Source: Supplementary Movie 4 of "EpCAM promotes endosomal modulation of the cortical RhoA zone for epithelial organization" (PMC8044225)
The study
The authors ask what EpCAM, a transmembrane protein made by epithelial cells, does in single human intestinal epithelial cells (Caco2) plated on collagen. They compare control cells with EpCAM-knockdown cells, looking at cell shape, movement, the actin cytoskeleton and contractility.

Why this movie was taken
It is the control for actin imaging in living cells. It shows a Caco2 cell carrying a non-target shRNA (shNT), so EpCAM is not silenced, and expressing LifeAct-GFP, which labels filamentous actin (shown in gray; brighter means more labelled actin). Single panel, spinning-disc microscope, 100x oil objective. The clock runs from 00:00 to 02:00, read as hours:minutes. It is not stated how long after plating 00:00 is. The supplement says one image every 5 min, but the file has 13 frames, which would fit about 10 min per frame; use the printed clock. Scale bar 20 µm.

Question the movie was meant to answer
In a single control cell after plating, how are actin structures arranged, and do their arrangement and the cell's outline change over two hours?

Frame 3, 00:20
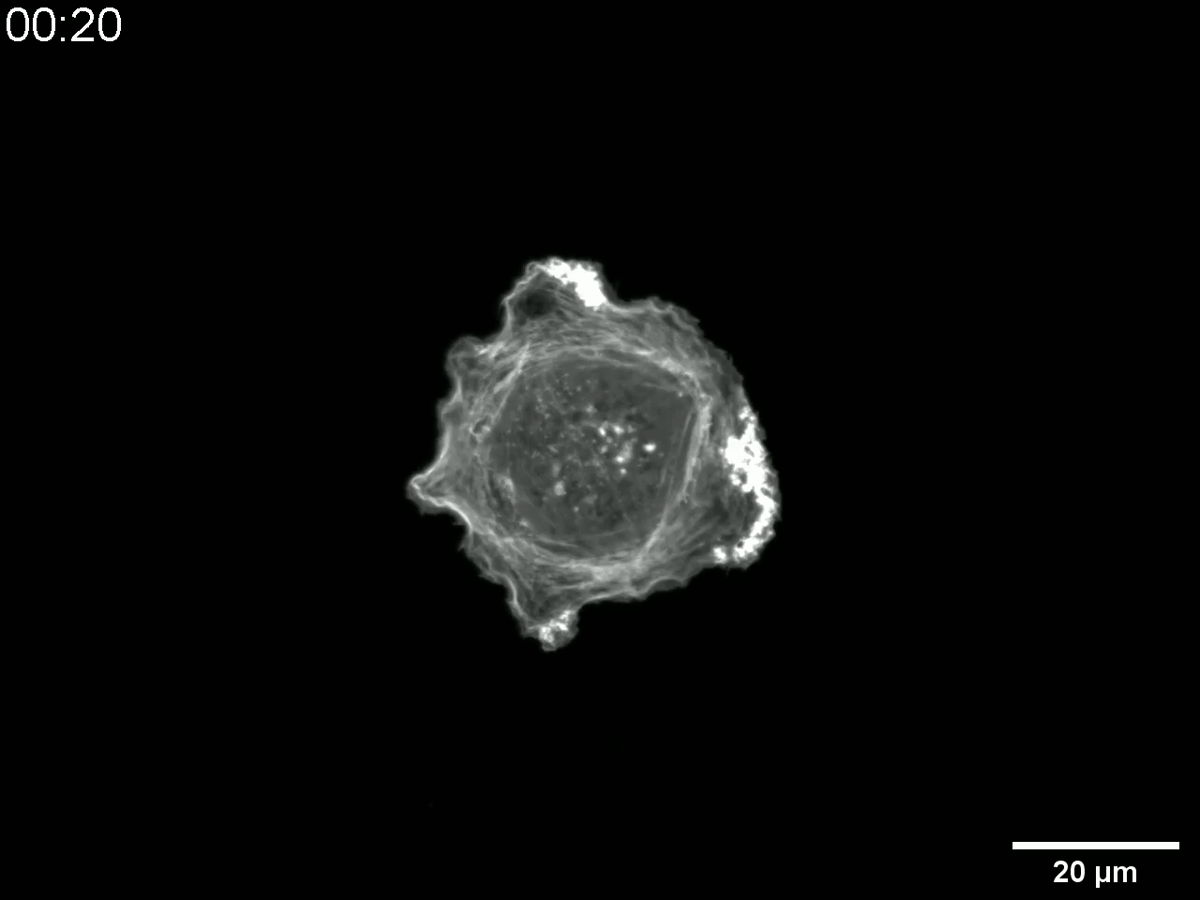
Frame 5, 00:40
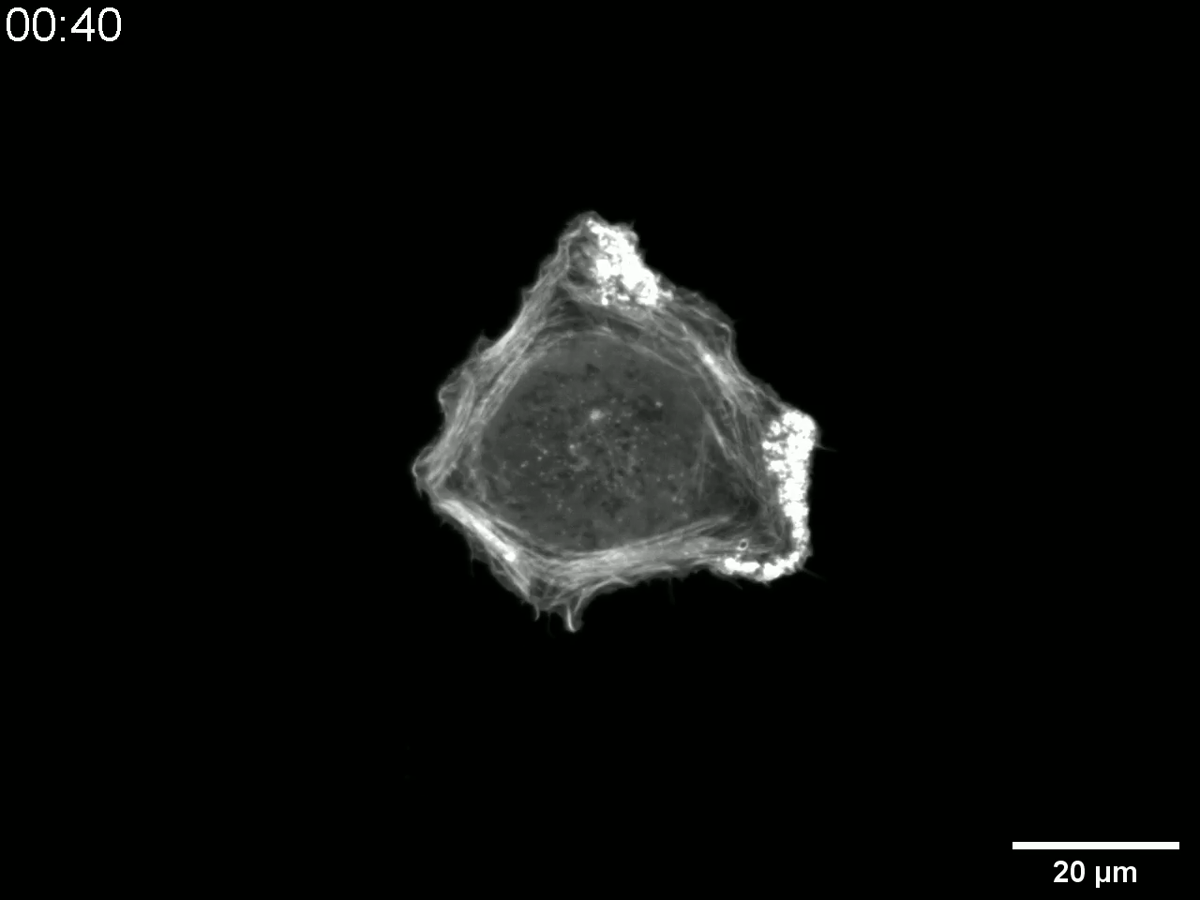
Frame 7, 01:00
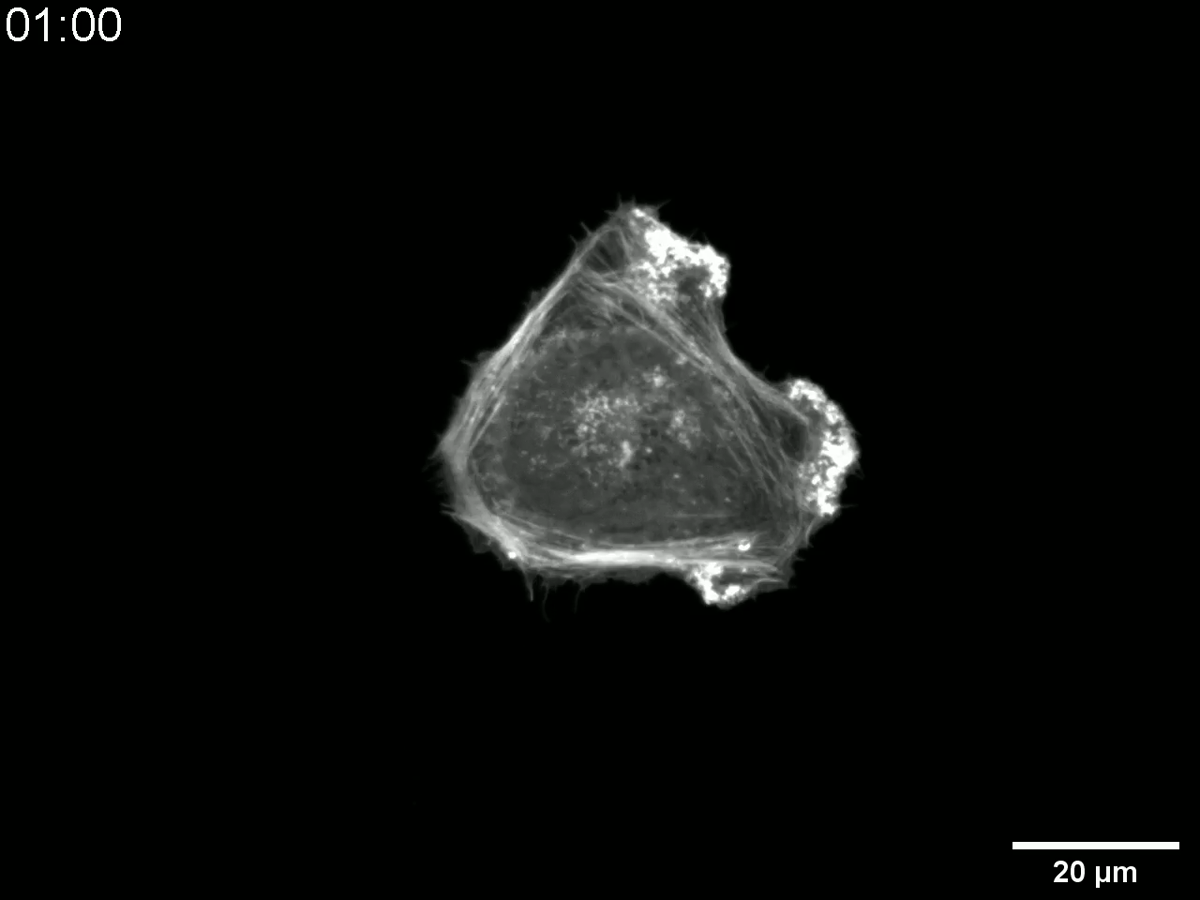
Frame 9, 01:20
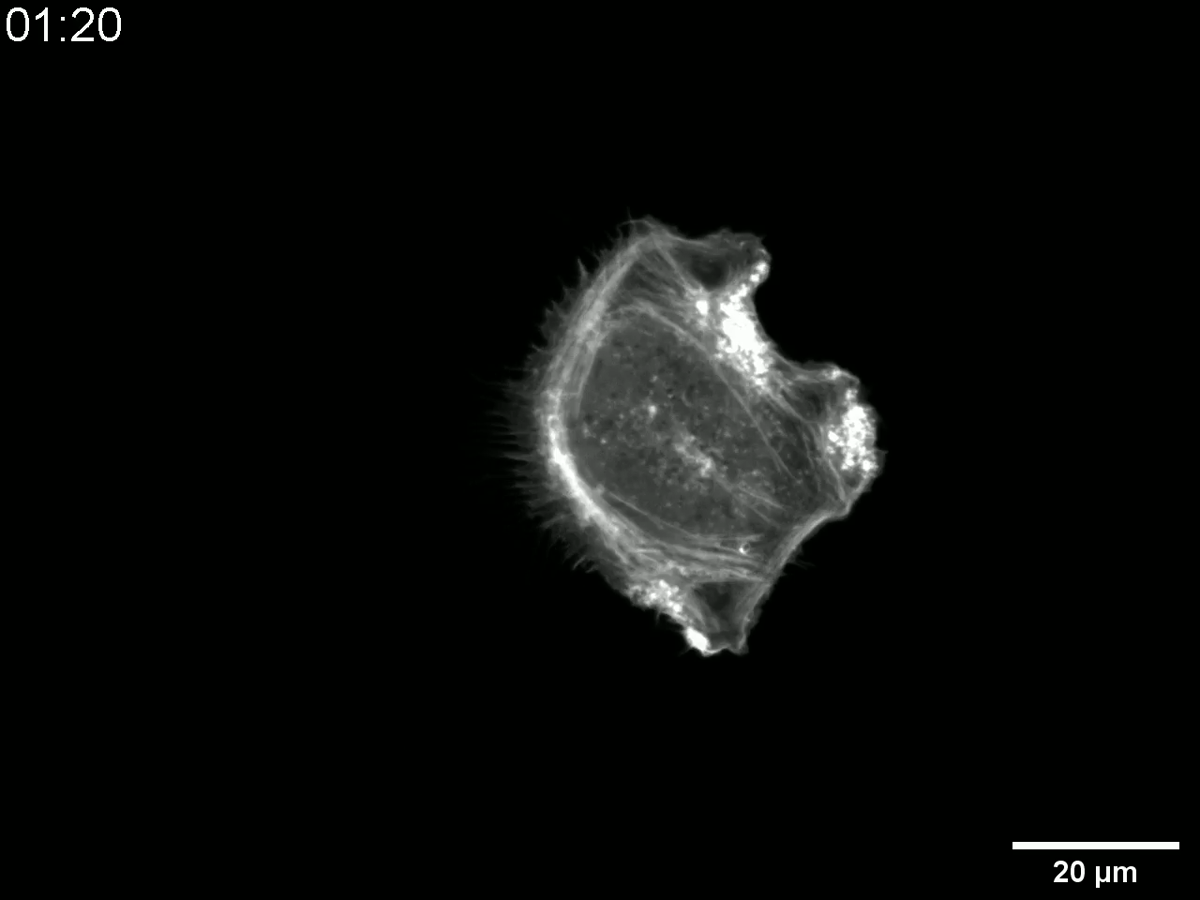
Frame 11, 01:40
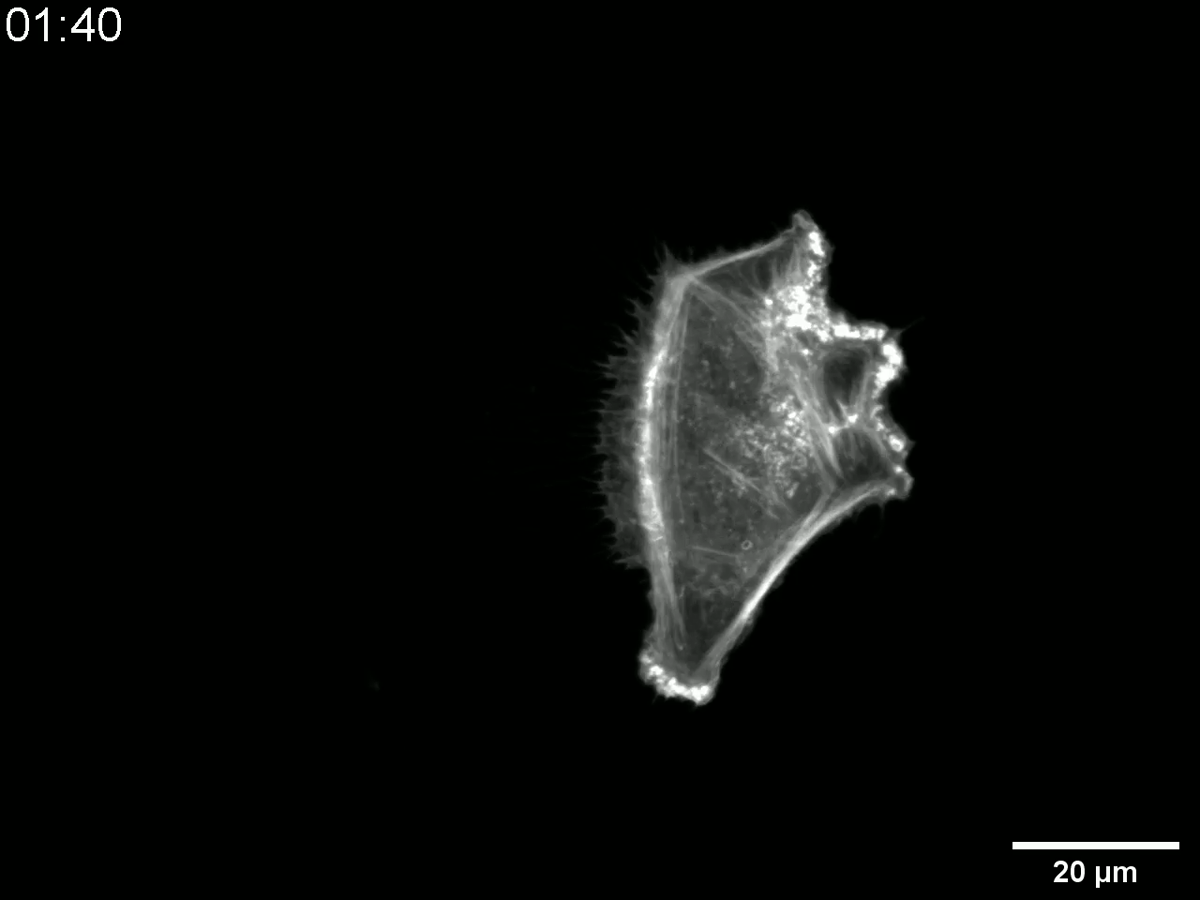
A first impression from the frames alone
Dense actin puncta mark where the edge advances, and their loss marks stalled or retracting edge. Seen: a nearly continuous punctate rim breaks into patches by 00:10-00:20, and most patched edge then advances. The lower lobe loses its puncta by 00:30 and draws in; the lateral pole loses most of its puncta by 01:50, tapers and stalls. My earlier edge comparison found at least three-quarters of the brightest edge advanced over the next 10 min when such edge was present, against at most two-fifths of the rest. Unusual: the actin is a granular field several micrometres deep, not the thin smooth band of a classical lamellipodium. Inference: these could be packed ruffles, microvillus-like folds or podosome-like sites, so an enterocyte could be using brush-border-like or invasive structures at its front. Whether puncta drive advance or follow it is unresolved at 10 min.

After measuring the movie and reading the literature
Grainy actin patches mark one cell's advancing edge
In the one human gut cell filmed, 33 of 35 bright, grainy actin stretches along the edge moved outward over the next ten minutes; this looks like ordinary ruffling at a cell's front, but what the grains are was not tested.

First, what could not be tested: no membrane marker, z-stack, fast imaging, inhibitor or second control LifeAct movie is available, so the identity of the grains, cause and generality are untested. The one other LifeAct movie, of a knockdown cell, does not show the relation consistently (1 of 8 intervals).

Within the one control cell the observation holds. Granular actin begins all round the rim and by 10-20 min is confined to patches on lobes that go on extending. I sampled the outline every micrometre, scored bright actin within 2.5 µm and measured displacement to the next frame. Of 35 punctate stretches in frames 2-12, 33 advanced; two of the 35 look like stress fibres, giving 31 of 33 without them. By sample, 92% of punctate edge advanced and 2% retracted, against 27% and 48% elsewhere. The relation was positive in 11 of 11 intervals, survived circular shifting and held over an eight-fold range of cut-offs.

Two parts need trimming. Edge that has just lost puncta mostly slows: 52% still advances and 29% retracts. Puncta are also not required, since much advancing edge lacks them. Direction of cause is open: puncta match the past ten minutes (0.69) as well as the next (0.66), and newly punctate edge had mostly already advanced.

The patches are 2-5 µm deep with grains about 1.2 µm apart, partly clipped by the display. The simplest reading is packed ruffles on an active lamellipodium. Control cells in phase contrast, without LifeAct, show dark scalloped fronts and smooth rears (by eye). One fixed control cell has a dense actin cap with faint diffuse paxillin and another a granular alpha-actinin-rich protrusion. No rosettes appear in the talin and vinculin panels, against podosomes, though those are other cells. Microvillus-like folds remain possible.

Evidence against generality: the control LifeAct cells in Fig. 2a and 6j have mostly smooth, pale edges, so the granular look may belong to this cell, its LifeAct level or its contrast.

The paper shows the movie but, in the text and figures opened, describes arcs, radial fibres and stress fibres, not these patches. The nearest paper opened, PMC3744483, places an actin bundler in microvillus-like protrusions and lamellipodia of spreading cells. That ruffle actin accompanies protrusion is established knowledge. What is left is a measured association in one cell: a known kind of behaviour, of low interest until repeated and identified.

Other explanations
1. Microvillus-like folds or membrane reserve (about 15%). For: frame 1 has a granular rim and bright granules over the cell centre. Against: patches are gained on edge that has mostly already advanced, and bright edge area rises from 58 µm² (frame 1) to 106 µm² (frame 5), not a simple using-up. Ezrin and villin untested.
2. Podosome- or invadopodium-like sites (about 5%). For: dot-like, about 1.2 µm spacing. Against: merged irregular texture, no visible rings (but clipped); no rosettes in paxillin, talin or vinculin panels of other control cells. Untested in this cell.
3. Thickness or LifeAct level alone (about 5%). For: faint paxillin in the Fig. 2b cap; smooth edges in other LifeAct cells. Against: the cell centre, 5-6 µm high in Fig. 3a (a different cell), stays dim here while the edge saturates; a confocal plane weakens this argument.
Separate from identity: whether puncta drive or follow advance is unresolved.

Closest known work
Nearest opened: PMC3744483 (passages): swiprosin-1 concentrates in microvillus-like protrusions and lamellipodia and promotes cell spreading. Same: microvillus-like actin structures and lamellipodia in spreading cells. Differs: CHO, HeLa and T cells, fixed spreading assay, no granule-to-edge-motion measure in the passages read.
PMC4659588 (opened, passages): a model with dense 'actin islands' that trap Rac1 and can be denser toward the front. Differs: simulation; islands hypothesised; no Caco2 edge tracking.
PMC8042924 (abstract only): Rac1 activation makes dorsal ruffles. PMC3914813 (abstract only): lamellipodia come and go, and a stabilised one can take the lead.
The general link of ruffle or lamellipodial actin with protrusion is established knowledge. Left as new: only the measured association for a granular actin field in one single Caco2 cell.

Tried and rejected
- Puncta lead advance: not supported; past and next correlations are about equal.
- Loss means retraction: too strong; 52% still advances, 29% retracts.
- Puncta needed for advance: no; 27% of non-punctate edge advances.
- Knockdown LifeAct movie, mean edge brightness against next displacement: rho -0.32, -0.38, 0.50, -0.04, 0.29, 0.05, 0.17, 0.03 in frames 2-9; only frame 4 significant. Bright edge moved +2.1 against -0.1 µm in frame 4 and +0.7 against -1.7 in frame 6 (not significant), but -2.0 against -0.6 in frame 3, the opposite sign. The same brightness metric in the control gives 0.39-0.86 in all 11 intervals. A weak negative: an almost stationary disc after frame 3, uneven background, 12-min steps.
- Movie 6: AHPH vesicles only, not a test.
- Phase-contrast edge darkness judged by eye, not measured.

